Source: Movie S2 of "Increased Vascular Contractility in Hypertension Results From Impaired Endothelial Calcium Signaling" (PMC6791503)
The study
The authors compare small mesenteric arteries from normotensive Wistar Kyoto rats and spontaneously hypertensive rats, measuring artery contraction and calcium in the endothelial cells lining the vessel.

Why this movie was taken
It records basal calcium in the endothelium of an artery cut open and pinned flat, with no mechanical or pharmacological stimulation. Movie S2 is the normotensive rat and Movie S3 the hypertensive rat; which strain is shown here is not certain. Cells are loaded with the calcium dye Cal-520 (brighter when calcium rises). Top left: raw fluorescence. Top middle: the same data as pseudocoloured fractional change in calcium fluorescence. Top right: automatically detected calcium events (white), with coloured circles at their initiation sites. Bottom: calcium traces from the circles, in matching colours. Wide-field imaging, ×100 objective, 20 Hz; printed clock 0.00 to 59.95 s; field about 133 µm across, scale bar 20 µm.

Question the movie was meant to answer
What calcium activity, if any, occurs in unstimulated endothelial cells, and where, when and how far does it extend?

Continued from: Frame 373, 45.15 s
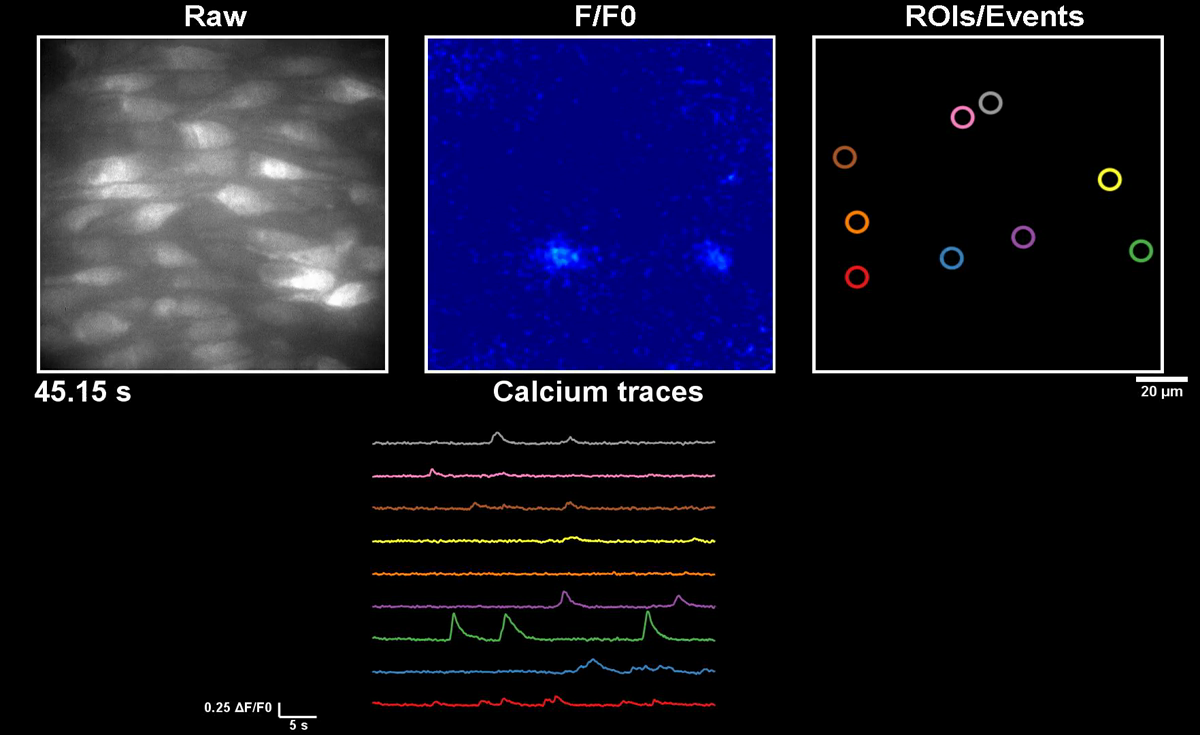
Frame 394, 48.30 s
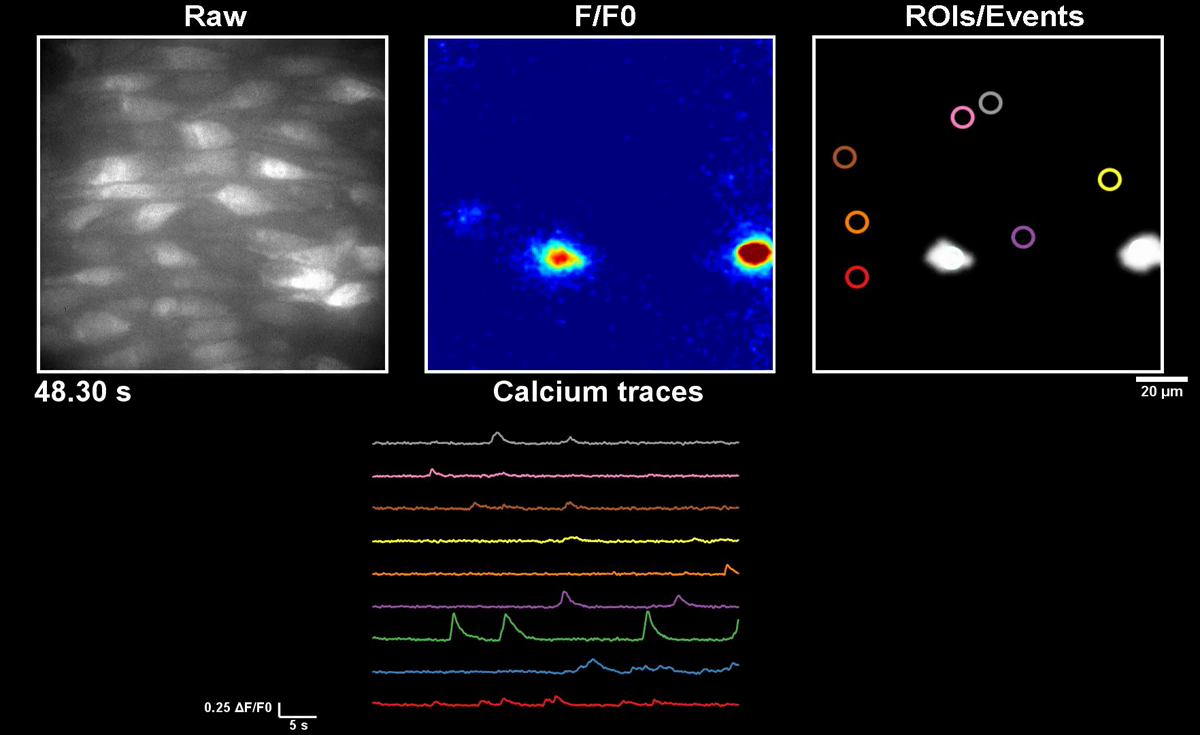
The hesitating site has surged again, and the third cell has begun a fourth strong event. At the hesitating site the weak rise never fully cleared, so what I called fading was a pause. From about 46.2 s it intensified, reached roughly 22 µm by 47.95 s with its trace near 0.15 ΔF/F0, and is now contracting onto its origin. As in its first event, lingering weak release probably primed nearby IP3 receptors.

The third cell was quiet at 47.30 s, a small focus by 47.95 s, and already reaches the field edge, with its trace near 0.35 and climbing. Its onset gaps of roughly 6, 19 and 12 s argue against a fixed clock. The prolonged focus about 14 µm away faded just beforehand; priming is possible, but no rise visibly travelled between them.

The last silent circled site fired near 46.6 s, peaking at about 0.15 ΔF/F0, and is almost clear. It lies 38 µm from the hesitating site and stayed local, so both probably fired independently. The site of the tiny focus also released for a third time, from about 45.5 to 47.4 s, again weak and confined to a short streak along its cell.

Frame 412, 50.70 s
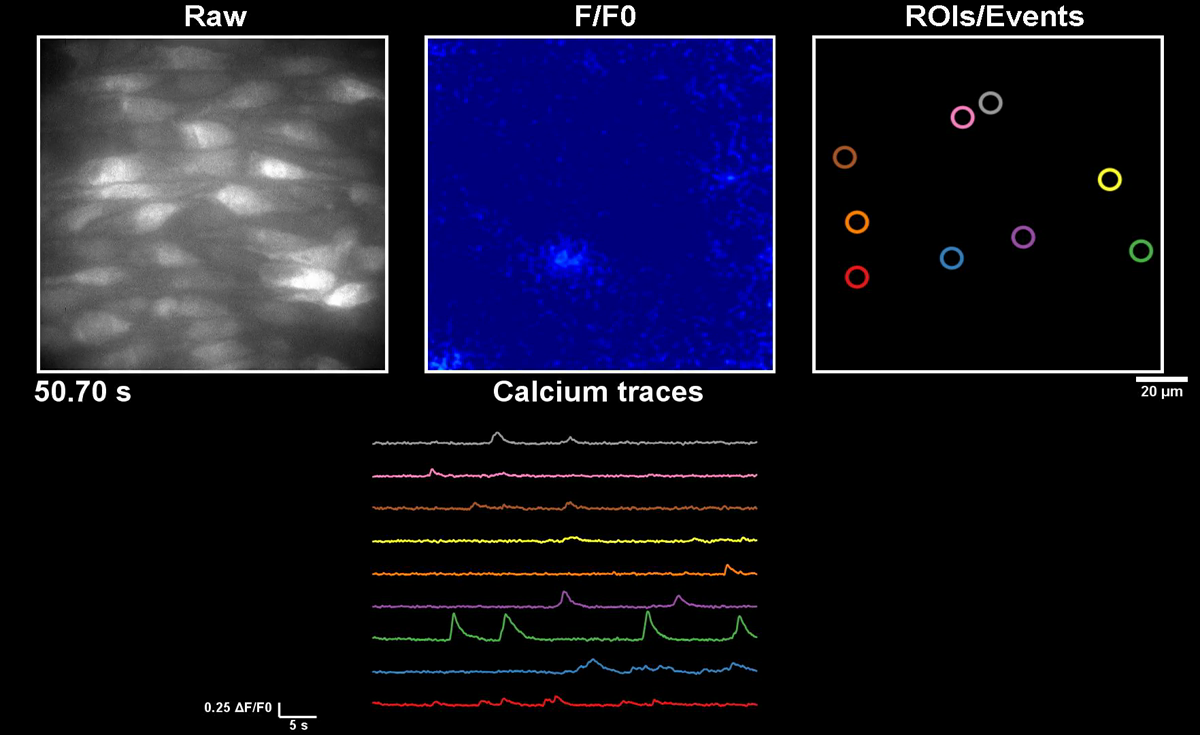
The sheet is returning to rest, and its two main events end in the different ways their cells have shown before. The third cell peaked soon after 48.3 s at roughly 0.45 ΔF/F0, slightly below its earlier peaks, while the raised area kept widening toward the field edge until about 48.75 s. Its origin then cleared first, leaving only edge-side calcium by 50.00 s. Four events following this course strengthen the idea of a preferred route there. The hesitating site instead shrank onto its origin, where a faint haze persists at 50.70 s. Weak release may continue there, so another surge remains possible.

The site of the tiny focus fired a fourth time by 48.75 s, only two to three seconds after its last release, stayed about 5 µm wide, and smeared along its cell by 49.50 s. It lies some 30 µm from the third cell with quiet tissue between, so it was probably independent. A faint, undetected corner patch could be a new start or noise.

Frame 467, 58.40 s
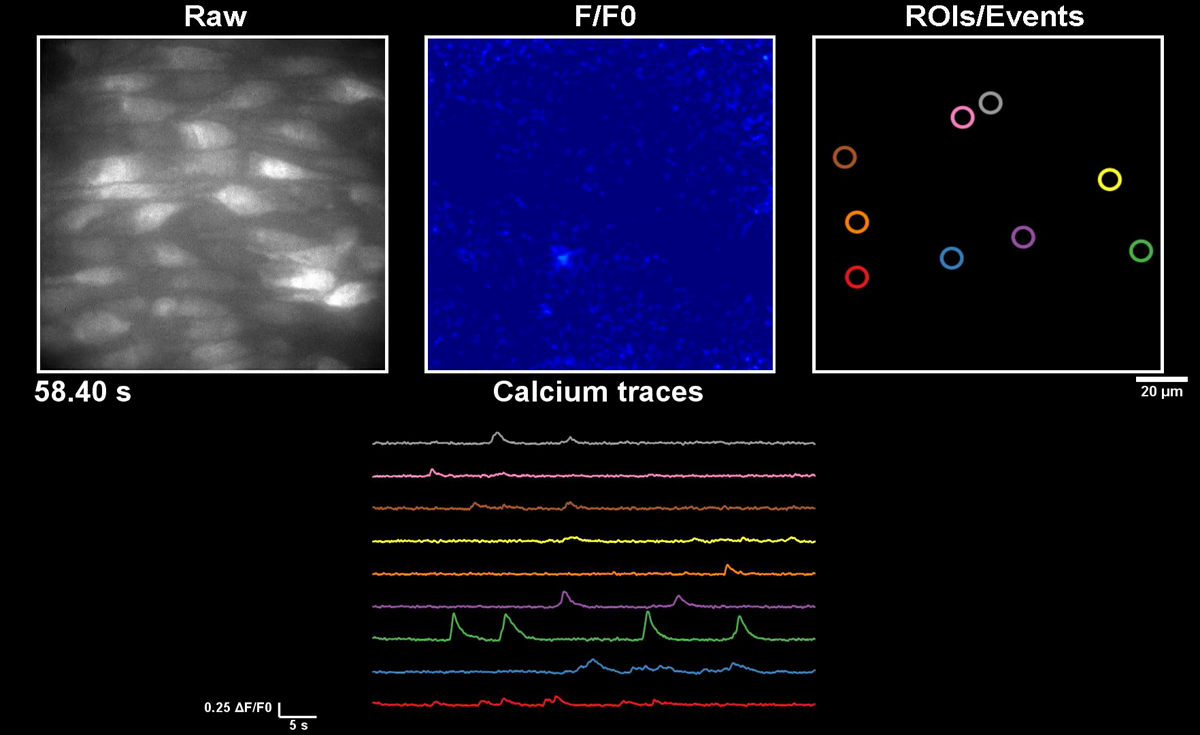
The endothelium is mostly at rest, its activity reduced to small local releases, with no strong event at any marked site. The corner patch I could not classify was a real event: by 51.85 s that cell's calcium was raised over nearly 20 µm, cut off by the field edge, and it had cleared by 53.35 s. The hesitating site also nearly cleared by then, and has since given only faint foci at 54.50 s and now, without surging. Its releases probably stay below the level that recruits neighbouring IP3 receptors.

The site of the tiny focus released twice more, very faintly near 52.2 s and more clearly near 55.4 s, smearing along its cell. Its repeated small, local events contrast with the third cell's large ones.

By 57.25 s an intense focus, only about 7 µm wide, had appeared close to the field edge, roughly 15 µm from the third cell's site. It lies about 26 µm from the earlier prolonged focus, so it is a different, previously quiet release site. It was gone by 58.40 s, and the third cell has not fired about a second later, so this release stayed local.

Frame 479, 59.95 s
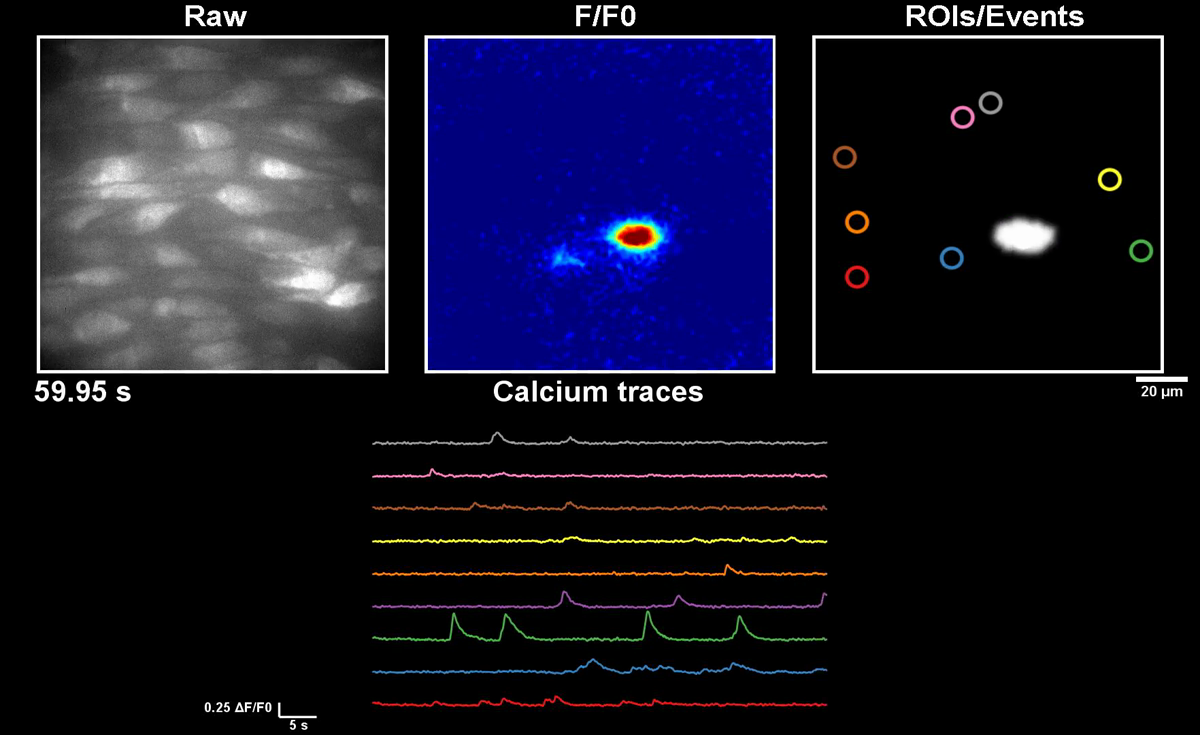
The mid-field cell begins its third event just as the recording ends, again turning a faint focus into a large rise within a second. Its site was barely raised at 59.00 s and an intense focus by 59.30 s. By 59.70 s it was stretched along the cell axis, and it is now about 24 µm long and 13 µm wide. Its trace is near 0.2 ΔF/F0, and growth has slowed, so IP3 receptor recruitment has probably filled most of the available region.

The hesitating site, 28 µm away, released weakly first and faded to a haze. It was also active before this cell's second event but silent before its first, so it may help trigger the cell but is not required. No wave crossed between them.

Over one minute, unstimulated endothelial cells repeatedly released calcium from preferred sites, irregularly in time. Events ranged from micrometre-scale foci to roughly cell-length rises. Spread into neighbours was never clearly shown, and no sheet-wide wave appeared.

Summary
The endothelium of this normotensive artery, unstimulated, releases calcium in brief, scattered events. Most start at a focus a few micrometres wide. Some fade there, while others grow within about a second to roughly a cell length, then clear over seconds. This fits IP3 receptors recruiting one another before pumps restore rest. No source was tested here, but in the same kind of preparation basal events needed ER stores and IP3 receptors, not external calcium (PMC6341391).

The sheet was near rest at 0 s, a tiny central focus came and went near 3.7 s, and a corner cell was strongly raised by 6.60 s. The third cell fired strongly near 10.4, 17, 36 and 48 s. The focal site from 13.00 s and the repeat edge site gave mostly small releases. The mid-field cell surged near 25, 40 and 60 s, each time after a faint start. The hesitating site surged near 28 s, pulsed weakly from about 34 to 40 s, and surged again near 47 s. The sheet quietened between events, and overlapping events were usually separated by quiet tissue. From other work, such calcium supports vessel relaxation, which was not measured here.

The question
The movie largely answers it. Basal activity clearly occurs: all nine circled sites and about a dozen uncircled ones fired at irregular times, and many fired repeatedly. The frame at 17.40 s shows separate sites active together, and 40.25 and 59.95 s show the mid-field cell repeating. The final traces summarise the timing of the marked sites only. Extents ranged from about 5 µm to roughly 30 µm, with no sheet-wide wave. Whether calcium crossed into neighbours is unresolved, because cell borders are unclear, out-of-focus light widens events, and the field edge cuts some off. The companion recording from a hypertensive rat showed far fewer clear rises by the same count (7 against 34), but one field per strain cannot establish an effect of hypertension.

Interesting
1. The third cell reached similar peaks (about 0.45–0.5 ΔF/F0) after gaps of roughly 6, 19 and 12 s, whereas the hesitating site gave graded releases. Some cells may release almost all-or-none once triggered. I am fairly sure of the pattern in these cells, less of the cause. Graded IP3 uncaging with an ER calcium sensor would test it.

2. The third cell cleared its origin first each time, with calcium lingering toward the field edge, while the hesitating site shrank back onto its origin. ER or receptor layout may set these routes. I am moderately sure of the difference. A wider field with ER and IP3 receptor labelling would test it.

3. Some sites may prime others. One uncircled spot fired twice, near 18.9 and 27.4 s, each time just over a second after the peak of the focal site 12 µm away. The hesitating site was active before two of the three mid-field events, and a separate focus lit between their origins at 41.70 s. Chance is plausible and my confidence is low. Longer recordings with membrane labelling, local uncaging and gap-junction block would help.

